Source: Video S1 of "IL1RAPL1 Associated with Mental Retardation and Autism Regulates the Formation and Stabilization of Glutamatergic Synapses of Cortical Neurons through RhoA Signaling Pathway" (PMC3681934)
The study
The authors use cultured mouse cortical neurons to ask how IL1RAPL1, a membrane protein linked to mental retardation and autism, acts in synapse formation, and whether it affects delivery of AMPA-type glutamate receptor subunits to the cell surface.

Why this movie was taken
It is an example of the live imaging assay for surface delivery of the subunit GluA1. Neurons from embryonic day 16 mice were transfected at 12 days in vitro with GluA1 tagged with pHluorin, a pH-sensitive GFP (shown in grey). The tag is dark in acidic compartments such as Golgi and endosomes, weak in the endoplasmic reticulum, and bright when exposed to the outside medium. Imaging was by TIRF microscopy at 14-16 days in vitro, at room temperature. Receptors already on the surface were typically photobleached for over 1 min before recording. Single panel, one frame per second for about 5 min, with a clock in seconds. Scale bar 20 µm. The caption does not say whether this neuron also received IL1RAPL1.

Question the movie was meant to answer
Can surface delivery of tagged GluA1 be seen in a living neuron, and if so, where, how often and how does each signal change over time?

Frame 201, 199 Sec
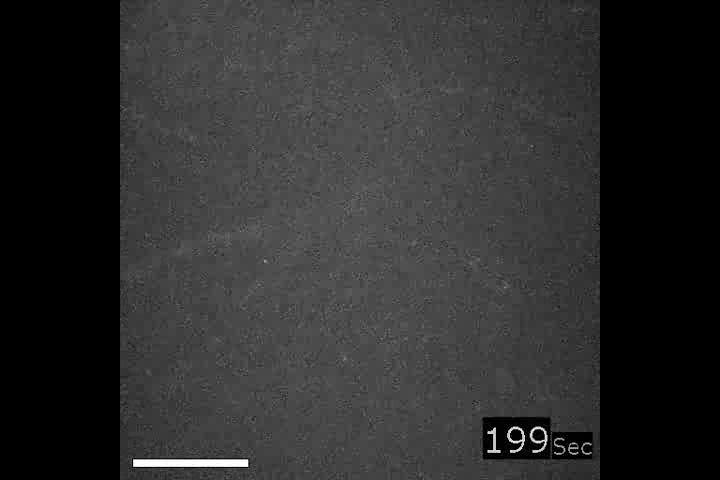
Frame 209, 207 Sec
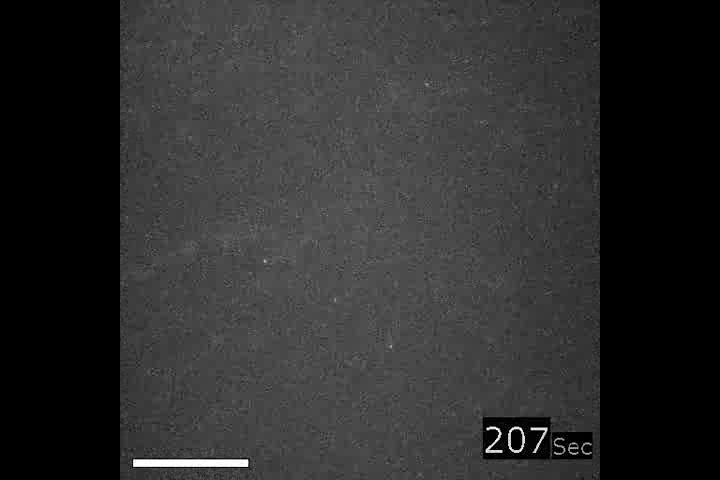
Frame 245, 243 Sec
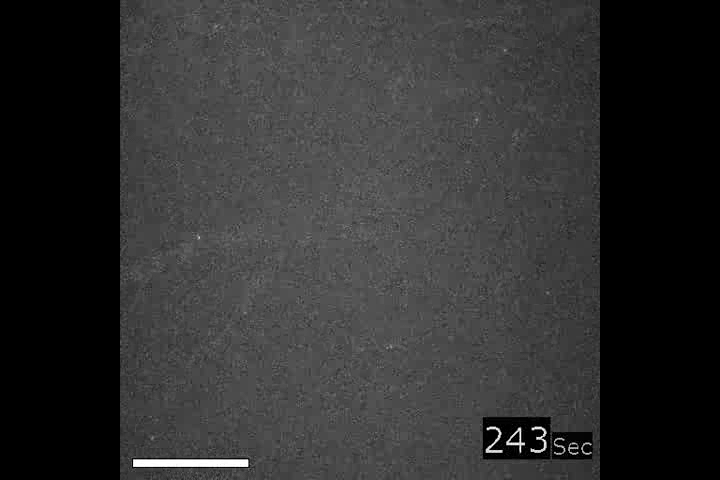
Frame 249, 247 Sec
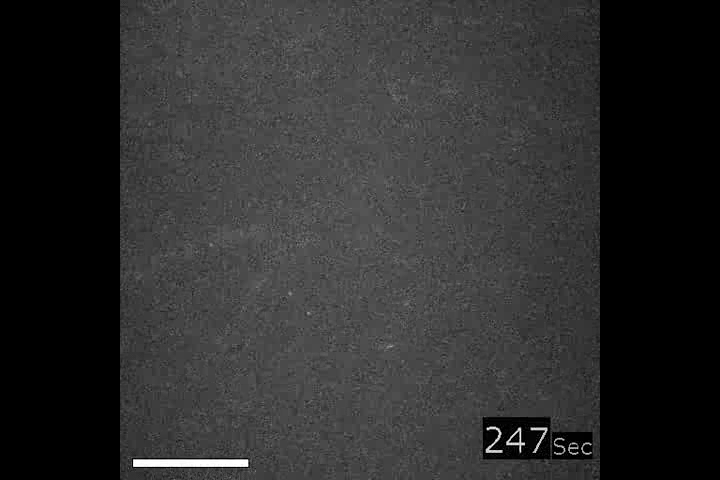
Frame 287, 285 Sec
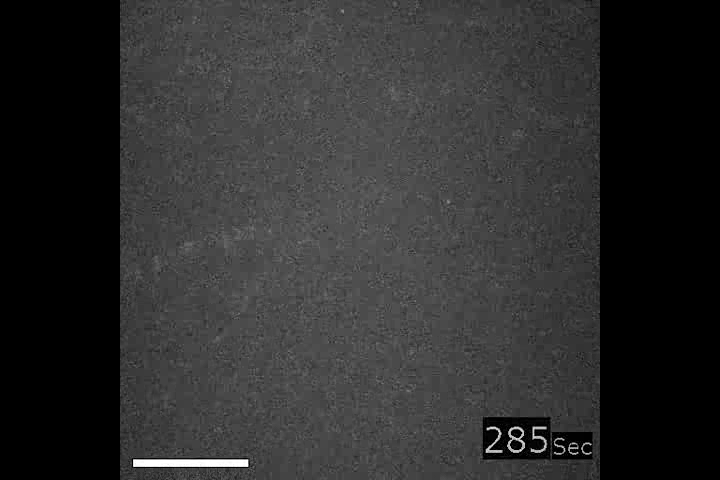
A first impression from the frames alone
One patch lights four times in about 80 s and resolves into two adjacent points that switch partly independently. Frames: the same site is lit at about 200-209, 240-249, 256-265 and 281-283 s, with dark gaps between. From 240 s it shows two points under a micrometre apart; one joins about 2 s after the other, they end at different times, and only one returns at 281 s. Most other sites light once. Inference: a favoured fusion spot, two pores of one tubular endosome that open and close, recapture of receptors in two nanodomains, or two blinking emitters. Independent switching of neighbours argues against a simple focus or display change. Compression limits trust in the fine shape.

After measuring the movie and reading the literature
One relighting receptor spot scored as three deliveries
At one place in one neuron culture, two fixed points of light about 0.65 micrometres apart switch partly separately, one of them lighting four times in 84 seconds and going dark between, and the paper's figure marks three of those flashes as three receptor deliveries although blinking tags or a reopening vesicle could look the same.

The assay treats a sudden dot of light as a vesicle delivering receptors to the surface. The cause of the flashes here cannot be proved: that needs acid pulses, a second tag or photon-calibrated raw data, none available. What follows concerns one site in one movie.

Seen: one point lights four times, in frames 202-211, 244-251, 258-267 and 283-285, always within 0.1 um. The three long bursts have nearly equal levels (67, 62, 62), the short last one is dimmer (47), and between them the point is at baseline. A second point, 0.65 um away, behaves differently: faint in the first burst, glowing through the first supposed dark gap, brightening before its neighbour returns, and alone for two frames after the third burst. The first reader was thus right about two partly independent points, wrong that the whole patch goes dark. Video S2, a separate encoding of the same data, shows the same dashes. The apparent partial coupling of the points cannot be trusted, since they share a compression block.

How common is it? Of 87 sites with a long event, 8 repeat, but only two go clearly dark between and only this one reaches baseline; some others are flicker on lasting features. I therefore make no claim about hot spots in general.

Cause, inferred: blinking of a few immobile tags or small clusters is my first choice, at about even odds. The bright point is flat and two-level; its long bursts match more closely than random triples (chance 0.025), though not once the short burst is included (0.13). Field-wide, 3 of 58 long events decay, widths are stable and no spread remains afterwards. Against it, dark times are long, the dimmer point has intermediate levels, event brightness varies, only 35 of 58 events end within two frames by a strict rule, and the ring around this site rises slightly. A reopening pore, printed for GluR1 in PMC4217495, remains a serious rival: it suits the dim point better than the bright one.

The paper contains this site without comment. In Fig 7B, three of about 25 arrowheads map to 202, 243 and 259 s at this position; each arrowhead is described as an individual event, and the fourth burst is too short for the 5-frame rule. Figs 8 and 9 show only frequencies. If the three are one cluster relighting, this movie's count falls from about 25 to 23. Whether that affects any comparison between conditions is untested. Site relighting and GFP blinking are both known, so the result is one new example and a counting caveat.

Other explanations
(1) Persistent endosome with a pore that closes and reopens, ~28%. FOR: reported for SEP-GluR1 in neurons >10 DIV (PMC4217495); Left's residual glow, partial correlation, and slight ring rise. AGAINST: Right is flat and reaches baseline, whereas the printed cases decay and rarely reach it. Untested here. (2) Separate vesicles delivered to one favoured place, as Fig 7B counts it, ~10%. FOR: recurrence exceeds chance placement (inflated). AGAINST: same position and long-burst level, no visible fade. (3) Receptors re-trapped in two nanodomains, or an organelle moving in and out of the evanescent field, ~7%. AGAINST: fast transitions at a fixed place; neighbours out of step, which argues against a focus change. (4) Codec or display artefact, ~2% for the relighting (same in Video S2), but quite possible for Left's brightening with Right. (5) Chance overlap of unrelated events, ~3%: three long bursts plus a short one within 0.1 um.

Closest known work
PMC4217495 (opened): nearest. Same: SEP-tagged receptors including GluR1 in cultured neurons by TIRF, consecutive events at one place beyond chance (12-19% of persistent events), explained as pore closing and reopening. Different: 10 Hz, 37 C, decaying events, signal rarely back to background, no two separate neighbouring points in the passages read. What is left as new: one example with four flat bursts, baseline between, and a second point 0.65 um away partly out of step, plus the fact that a published figure scores it as three. PMC5531056 (opened): GFP/YFP blinking and reversible long-lived dark states under 488 nm; in fixed cells and resin, not pHluorin receptors. PMC10332039 (opened): GFP-type tags on GluA1 complexes as immobile TIRF spots that bleach stepwise; oocytes, relighting not seen in passages read. PMC6258823 (keyword passages only): only a reference-list passage returned, so not a test. PMC2794868 (opening only): repeated acidification with pHluorin receptors, a deciding method. Jullie 2014, cited in PMC4217495, not opened.

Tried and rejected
One moving spot (two fixed sources fit better). Frozen or duplicate frames. Focus or illumination change (neighbours out of step). Coupling of the points as biology (shared codec block). General hot-spot behaviour: dropped, because only 1-2 of the 8 repeat sites go clearly dark between bursts. Link to dendrites: long events are about twofold enriched on the brightest 10% of ridge (22% of 91), bright ones hardly (14% of 57), and no neurite is visible here (ridge percentile ~0.5); too weak to place events off the neuron. Single-frame detections not used. A check failed and was rerun as a check.

